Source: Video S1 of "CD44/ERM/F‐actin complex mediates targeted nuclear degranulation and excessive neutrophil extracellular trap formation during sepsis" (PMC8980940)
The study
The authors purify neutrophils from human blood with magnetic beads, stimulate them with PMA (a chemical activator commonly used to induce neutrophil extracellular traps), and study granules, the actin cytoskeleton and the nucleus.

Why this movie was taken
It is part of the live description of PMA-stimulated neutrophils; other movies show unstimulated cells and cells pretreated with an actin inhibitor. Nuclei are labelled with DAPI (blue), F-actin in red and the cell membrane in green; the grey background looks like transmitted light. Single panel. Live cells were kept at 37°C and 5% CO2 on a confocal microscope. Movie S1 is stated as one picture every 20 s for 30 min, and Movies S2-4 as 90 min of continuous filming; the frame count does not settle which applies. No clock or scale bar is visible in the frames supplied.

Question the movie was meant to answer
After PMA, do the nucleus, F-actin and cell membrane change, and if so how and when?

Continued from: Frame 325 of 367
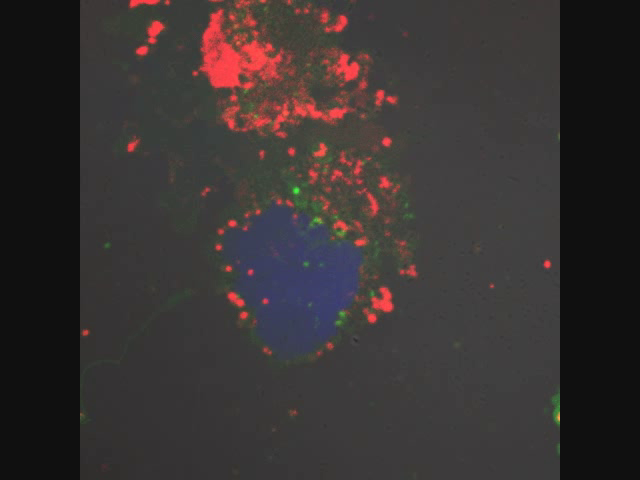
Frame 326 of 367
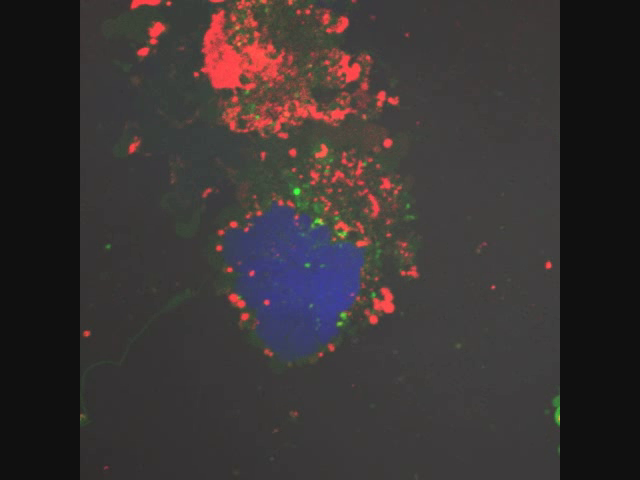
Neither neutrophil visibly changes state in this single step. Faint structures return all at once: the neighbour's pocket regains a thin, lobed outline, the tethered strand can be traced again along its length, and low membrane bumps reappear around the central cell's nuclear margin. Membranes would not rebuild together in one step, so they were there throughout. This supports my frame 325 reading that weak detail had been lost from the image, and it makes the dimming of the pocket at frames 320 and 325 poor evidence of further collapse. The pocket's emptied interior, which developed gradually earlier, remains.

The central cell's DAPI brightens in the same step without its outline shrinking, so the chromatin has not recompacted. It remains swollen and confined, scalloped against the ring-shaped vesicles, with no DAPI in the cytoplasm. F-actin puncta and free specks shift together slightly, which is drift, and the F-actin islands persist. The bumps that remain suggest a cortex still weakly supporting its membrane, while the chromatin stays contained.

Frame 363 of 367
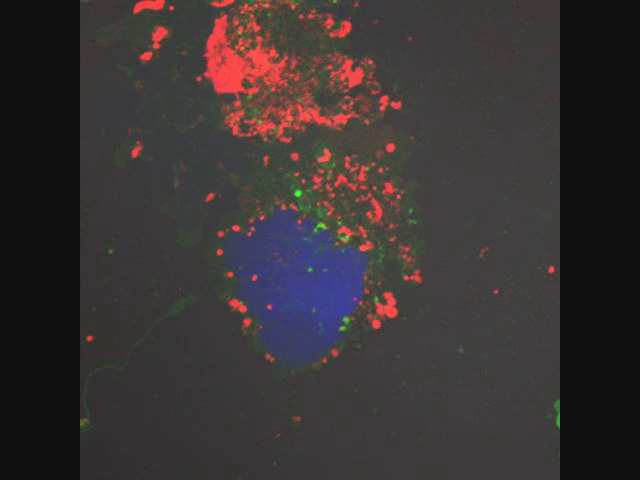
The central neutrophil's nucleus is still creeping outward, now by only a few per cent in DAPI area. After allowing for the drift shared by free specks, the two or three F-actin puncta at the upper lobe facing open substrate end slightly farther out, and the DAPI border moves with them, while the border facing the vesicle-rich cytoplasm barely moves. This small, gradual shift fits the slow swelling of confined chromatin, although flattening remains possible. The notch and the vesicle-scalloped border persist, with no clear DAPI escape into the cytoplasm.

The F-actin islands and the neighbour's remnant hold their arrangement across several new pictures, so these residual aggregates are stable. The tethered strand and the pocket's lobed outline remain traceable, so neither has detached or collapsed.

A very faint DAPI-range signal over the neighbour's failed sheet becomes slightly stronger, while open background hardly changes. It is therefore probably a real signal in the sheet, and it does not follow the membrane label, which is fading. Thinly dispersed DNA would fit, and so would nonspecific dye binding to spilled contents. It is far weaker than the central nucleus and forms no fibres, so it is a hint of DNA from the neighbour, not a demonstrated trap.

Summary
PMA activates protein kinase C directly. In other work, this leads to actin disassembly, chromatin decondensation and sometimes extracellular traps. Times are given in frames; about 62 distinct pictures are each shown for six frames, which would span about 20 min at 20 s spacing or 90 min at about 1.5 min spacing.

The central neutrophil begins with compact lobes. Its nucleus enlarges from the first pictures, fastest between about frames 41 and 65, steadily until about frame 170, then ever more slowly. Its DAPI area grows seven- to eightfold, fitting decondensation plus some flattening. F-actin label concentrates into islands by frame 68, which fragment slightly by frames 110–134, then largely persist; the summed label changes far less than its distribution. Margin blebs become clear by frame 134 and enlarge by frame 241, when a continuous membrane can no longer be confirmed.

The neighbour extends a lobe, ruptures there at frame 170, then loses membrane from its opposite bulge from about frame 188. Its sheet reaches the central cell soon after frame 200. Central chromatin stays visibly confined through frame 363, so this cell never shows an extracellular trap.

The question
The movie answers partly. All three components change. The nucleus swells and its notch becomes shallower (frames 1, 68, 194, 363), F-actin label clumps and then partly fragments (68, 134, 194), and the membrane blebs and loses its continuous outline (134, 241, 313). Within the film, nuclear swelling is under way before the islands form, and membrane failure comes later. Actin may still have changed first: an unstimulated cell in a companion movie has a continuous cortical F-actin rim, which the central cell lacks at frame 1. Elsewhere, PMA-treated cells dismantle their cytoskeleton before chromatin swells and the membrane ruptures [PMC6138659]. The order here rests on one cell.

The frames cannot show that PMA caused the changes, because its addition is not visible. The unstimulated cell kept its shape and separate lobes, although its DAPI area also about doubled, so not all enlargement need be decondensation. Membrane-label fading is weak evidence of membrane loss, because free particles fade almost as much. Real times, flattening versus decondensation, and eventual DNA release remain unresolved.

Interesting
The neighbour ruptures without a visible DAPI-stained nucleus. Its early nucleus-like zone fills with F-actin label by frame 56, and a very faint DAPI-range signal builds over its failing bulge and sheet from about frame 160. The nucleus may have excluded dye, lie out of view, or be dispersing; I am confident of the pattern, not the cause. A wider field with a permeant DNA dye, followed by a membrane-impermeant one, would test this.

The central nucleus expands mainly away from its vesicle-rich cytoplasm, carrying marginal F-actin puncta outward. Chromatin swelling may push the cortex, with packed organelles resisting; moderate confidence, since flattening could contribute. Three-dimensional imaging with lamin and histone labels, with and without PAD4 or elastase inhibitors, would separate these.

F-actin-labelled islands and the neighbour's remnant persist after membrane failure, while other label disperses as a plume. They may be stable filaments or probe aggregates; low confidence. Photobleaching recovery, latrunculin treatment, and phalloidin staining after fixation could distinguish them.

